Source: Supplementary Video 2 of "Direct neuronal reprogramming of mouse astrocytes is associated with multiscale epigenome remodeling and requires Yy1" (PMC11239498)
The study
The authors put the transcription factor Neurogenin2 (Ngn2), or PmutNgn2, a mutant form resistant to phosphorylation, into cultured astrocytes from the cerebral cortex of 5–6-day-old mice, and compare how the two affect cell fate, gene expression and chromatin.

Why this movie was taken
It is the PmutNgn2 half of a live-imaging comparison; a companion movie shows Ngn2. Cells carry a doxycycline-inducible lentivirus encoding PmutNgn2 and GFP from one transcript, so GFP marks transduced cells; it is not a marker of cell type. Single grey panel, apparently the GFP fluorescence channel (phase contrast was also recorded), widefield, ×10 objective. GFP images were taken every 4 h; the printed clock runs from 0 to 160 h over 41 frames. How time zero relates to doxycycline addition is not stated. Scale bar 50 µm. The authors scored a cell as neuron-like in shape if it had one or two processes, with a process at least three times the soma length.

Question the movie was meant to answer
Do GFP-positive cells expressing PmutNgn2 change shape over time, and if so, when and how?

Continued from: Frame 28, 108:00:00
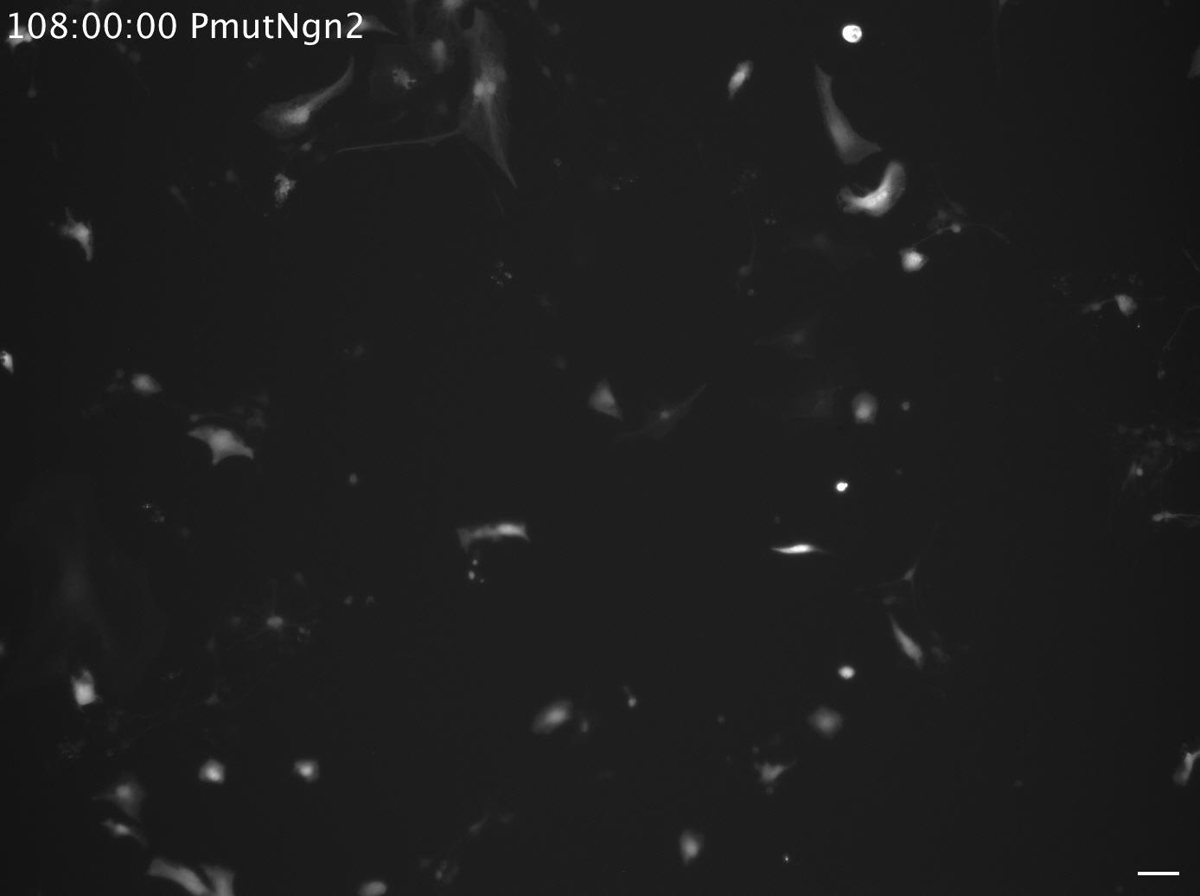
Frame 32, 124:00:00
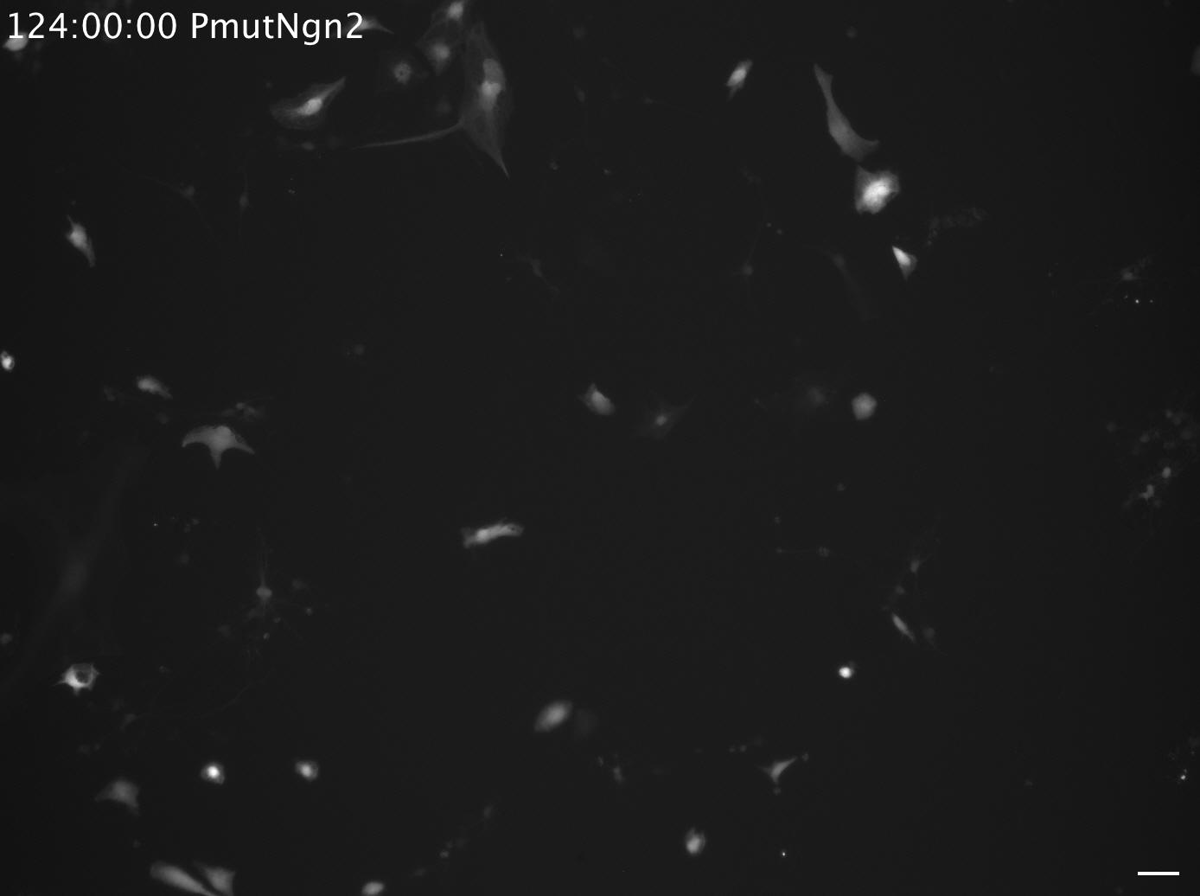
The transduced population keeps shrinking, but a larger share of what remains is now dim, small-bodied cells with neurite-like processes. At the upper left, two small somata each hold two opposite fine processes, about 60–90 µm long at 120 h, several soma lengths, so they meet the authors' shape criterion. Right of the upper centre, a small soma keeps its long process from 108 through 124 h, and the dim cell below the rod still has thin processes. Persistence over several 4 h steps fits microtubule-supported neurites better than brief exploratory extension, though identity is unproven. The left-of-centre cell raises fine upright processes several soma lengths long among many shorter branches, so it is neurite-bearing but has more than the criterion's two processes.

Losses continue. The bright spindle right of centre, probably the long-lived rod, and a nearby bright sphere both vanish within 4 h; the very bright upper-right sphere shrinks, then disappears by 116 h, favouring death. Toward the right edge, a compact soma rounds at 116 h and is in pieces by 120 h, as in apoptosis. A small cell at the upper right loses its long, fine process, rounds up and leaves only faint remnants, so outgrowth gives no clear protection. The multiprocessed cell keeps its left arm, while several broad or compact cells barely change.

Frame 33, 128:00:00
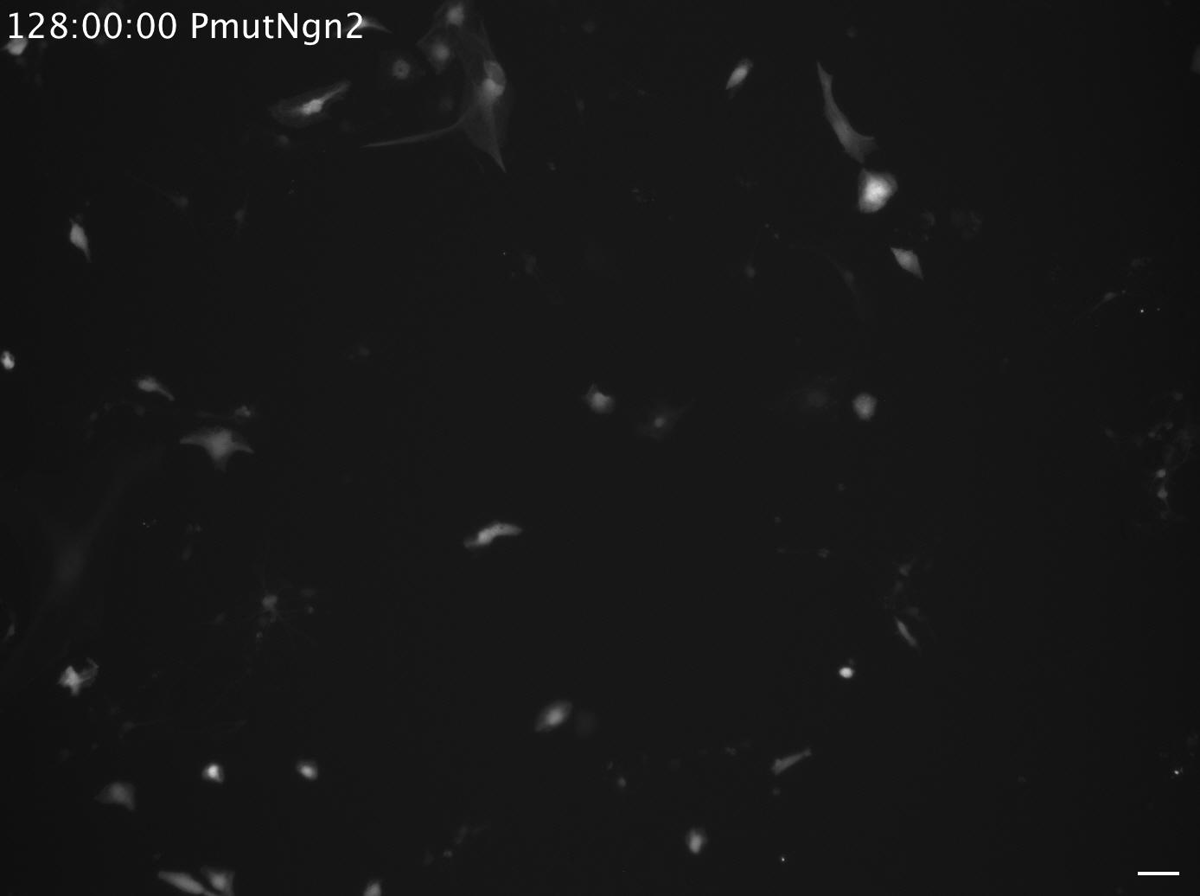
The surviving transduced cells are mostly remodelling rather than dying over these 4 h. No clear new death appears among the bright cells, and the bright rounded bodies present at 124 h are still attached, so rounding does not always mean imminent loss.

Fine processes on several dim cells look shorter. The upright processes of the left-of-centre cell fade to about a third of their strength relative to its soma, leaving many short, fine branches, and those of the upper-left pair are also less extended. Partial withdrawal would explain this, but the whole field is about a fifth dimmer at this time, which hides the thinnest processes, so the loss may look larger than it is. A very faint cell in the upper right-centre now has a narrower body and a thin, curved process several soma lengths long, with a second at the opposite pole. It is a new neuron-like candidate, though close to the detection limit.

Brighter cells look more glial: the upper-right wedge lengthens into a spindle, the lower-right triangular cell becomes a short rod, and the left-side crescent fills in again, probably through local actin-driven protrusion and retraction.

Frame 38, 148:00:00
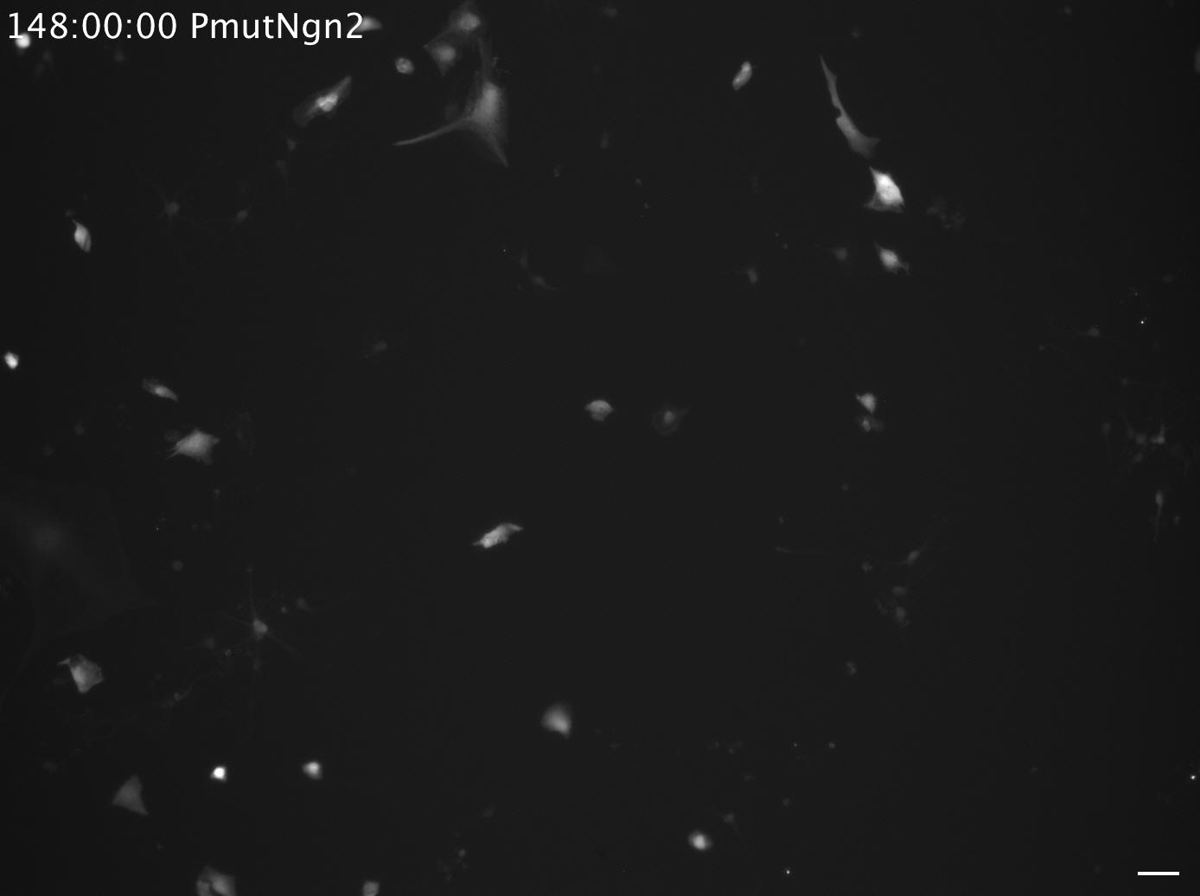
The surviving transduced cells now fall into two patterns: most brighter cells stay glia-like, while roughly ten dim, small-bodied cells carry fine processes. The left-of-centre cell radiates long processes in several directions: one downward of about 110 µm at 140 h, an upright one again clear at 148 h, and another toward the lower right. It is multipolar, beyond the one-or-two-process criterion. The upper-left pair also bear several fine processes each. Right of centre, a faint strand visible since about 120 h still runs from a small soma beside the group below the former rod, and right-edge cells show fine processes. Microtubule-supported outgrowth could explain these, although the field brightens again after 132 h, so some may simply be visible again. Dim GFP may reflect small volume or a weaker cassette, so it does not prove neuronal fate.

The upper right-centre candidate loses form: its compact soma trails one process at 136–140 h, shows a thin one on the other side at 144 h, then shortens, resembling exploratory migration more than stable polarity.

Losses continue: the lower-right rod and the teardrop below the former rod vanish by 132 h, and the bright sphere near them by 140 h. The left-side crescent arches and refills, and the multiprocessed cell's left arm shortens and thickens. Two lower-left rounded cells persist throughout, too long for ordinary mitosis.

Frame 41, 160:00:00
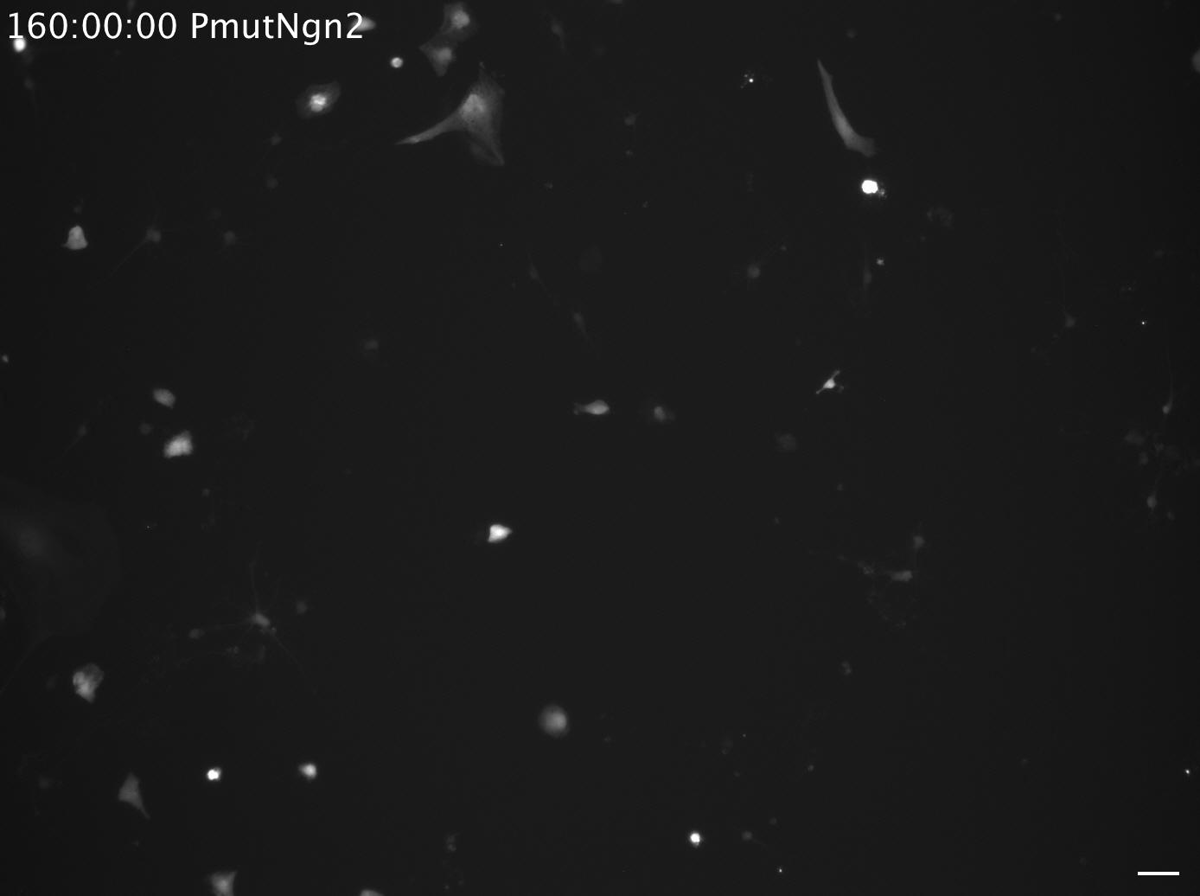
The transduced cells end the movie much depleted, still dying, with fine-processed forms confined mainly to dim, small-bodied survivors. A compact upper-centre cell breaks into specks by 152 h, and a far-left rounded cell has largely gone by 156 h, both suggesting death. The upper-right bright cell stays spread until 156 h, then collapses within 4 h into an intense, blebbed sphere, as in apoptosis; the spindle below it leaves little more than a speck.

Rounding can still reverse: right of centre, a cell that is compact at 156 h probably becomes the small soma with short, branched processes at 160 h. The left-of-centre cell keeps its upright process throughout, perhaps now better stabilised by microtubules, and another toward the lower right. Toward the right edge, a small soma sends up a fine process about 130 µm long at 160 h. One of the upper-left pair extends a long process while its partner keeps short ones, and two faint upper-centre somata carry thin processes from 156 h. The strand right of centre shortens toward its soma.

The multiprocessed cell remains broad. PmutNgn2-expressing cells therefore do change shape, but unevenly: some dim cells bear fine processes for many hours, while others retract, stay broad or die. GFP cannot establish neuronal identity.

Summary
PmutNgn2 is expected to engage a neurogenic gene programme in astrocytes, which must then shrink a broad glial body and build thin, microtubule-supported processes. GFP shares its transcript, so it reports cassette expression, not fate. No cell is clearly visible at 0 h. By 12 h GFP fills dozens of mostly broad, spindle-shaped or stellate cells, and it keeps rising to about 44 h. Until about 36 h, shape changes run both ways, as in motile glia. From about 28 h, cells round up, fragment or vanish, and losses continue to the end. Scattered slender forms before 64 h are brief. From 68–76 h, small somata with long, thin processes appear left of centre and near the right edge, followed by others below the rod (84–88 h) and at the upper left (104–124 h). Roughly ten dim, fine-processed cells are present at 124–148 h, beside a shrinking set of bright broad, compact or rounded cells.

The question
Yes, for a minority. GFP-positive cells are mostly broad or spindle-shaped at 36 h and many are more compact by 60 h. From about 68 h some contract to small somata with one or two fine processes several soma lengths long, 60 to over 100 µm, and so meet the authors' neuron-like criterion. Some hold such processes over several 4 h steps; others retract, and the left-of-centre cell turns from bipolar to unipolar and then multipolar, outside the strict criterion. The change is asynchronous. The movie gives no reliable conversion rate, because cells die, 4 h gaps break tracks and dim processes are easily missed. GFP cannot prove neuronal identity. The companion Ngn2 field shows only one clear cell of this kind at 124–148 h, which suggests more outgrowth with PmutNgn2, but one field each cannot establish it.

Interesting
GFP-bright bodies fall from about 90 at 36–60 h to about 30 at 160 h, many after rounding or fragmenting. The Ngn2 field falls at least as steeply, from about 55 to fewer than 10, so heavy loss is not special to the mutant. Death during conversion is likely, since blocking oxidative stress or ferroptosis helps glial reprogramming (PMC11394536), though viral stress, phototoxicity, migration or GFP silencing could contribute. Caspase and membrane-integrity reporters, with GFP-only and uninduced controls, would separate these; an antioxidant or Bcl-2 could test rescue.

Late fine processes occur mainly in dim cells, while bright cells stay broad or round up. High PmutNgn2 might be harmful, or small cells may simply contain little GFP; I have low confidence in a dose effect. Doxycycline titration, single-cell PmutNgn2 measurement and a constitutive membrane label would test it, and the label would also reveal neurites too faint in GFP.

The multiprocessed cell near the top has long, thin arms at 36–60 h but is broad at 108–160 h, the reverse of expected conversion. I am fairly confident of the shape change, but not of its cause. It might be a stellate glial cell re-spreading, or a cell resisting reprogramming. Denser tracking, followed by GFAP, βIII-tubulin and Ngn2 staining of the same cell, would help decide.

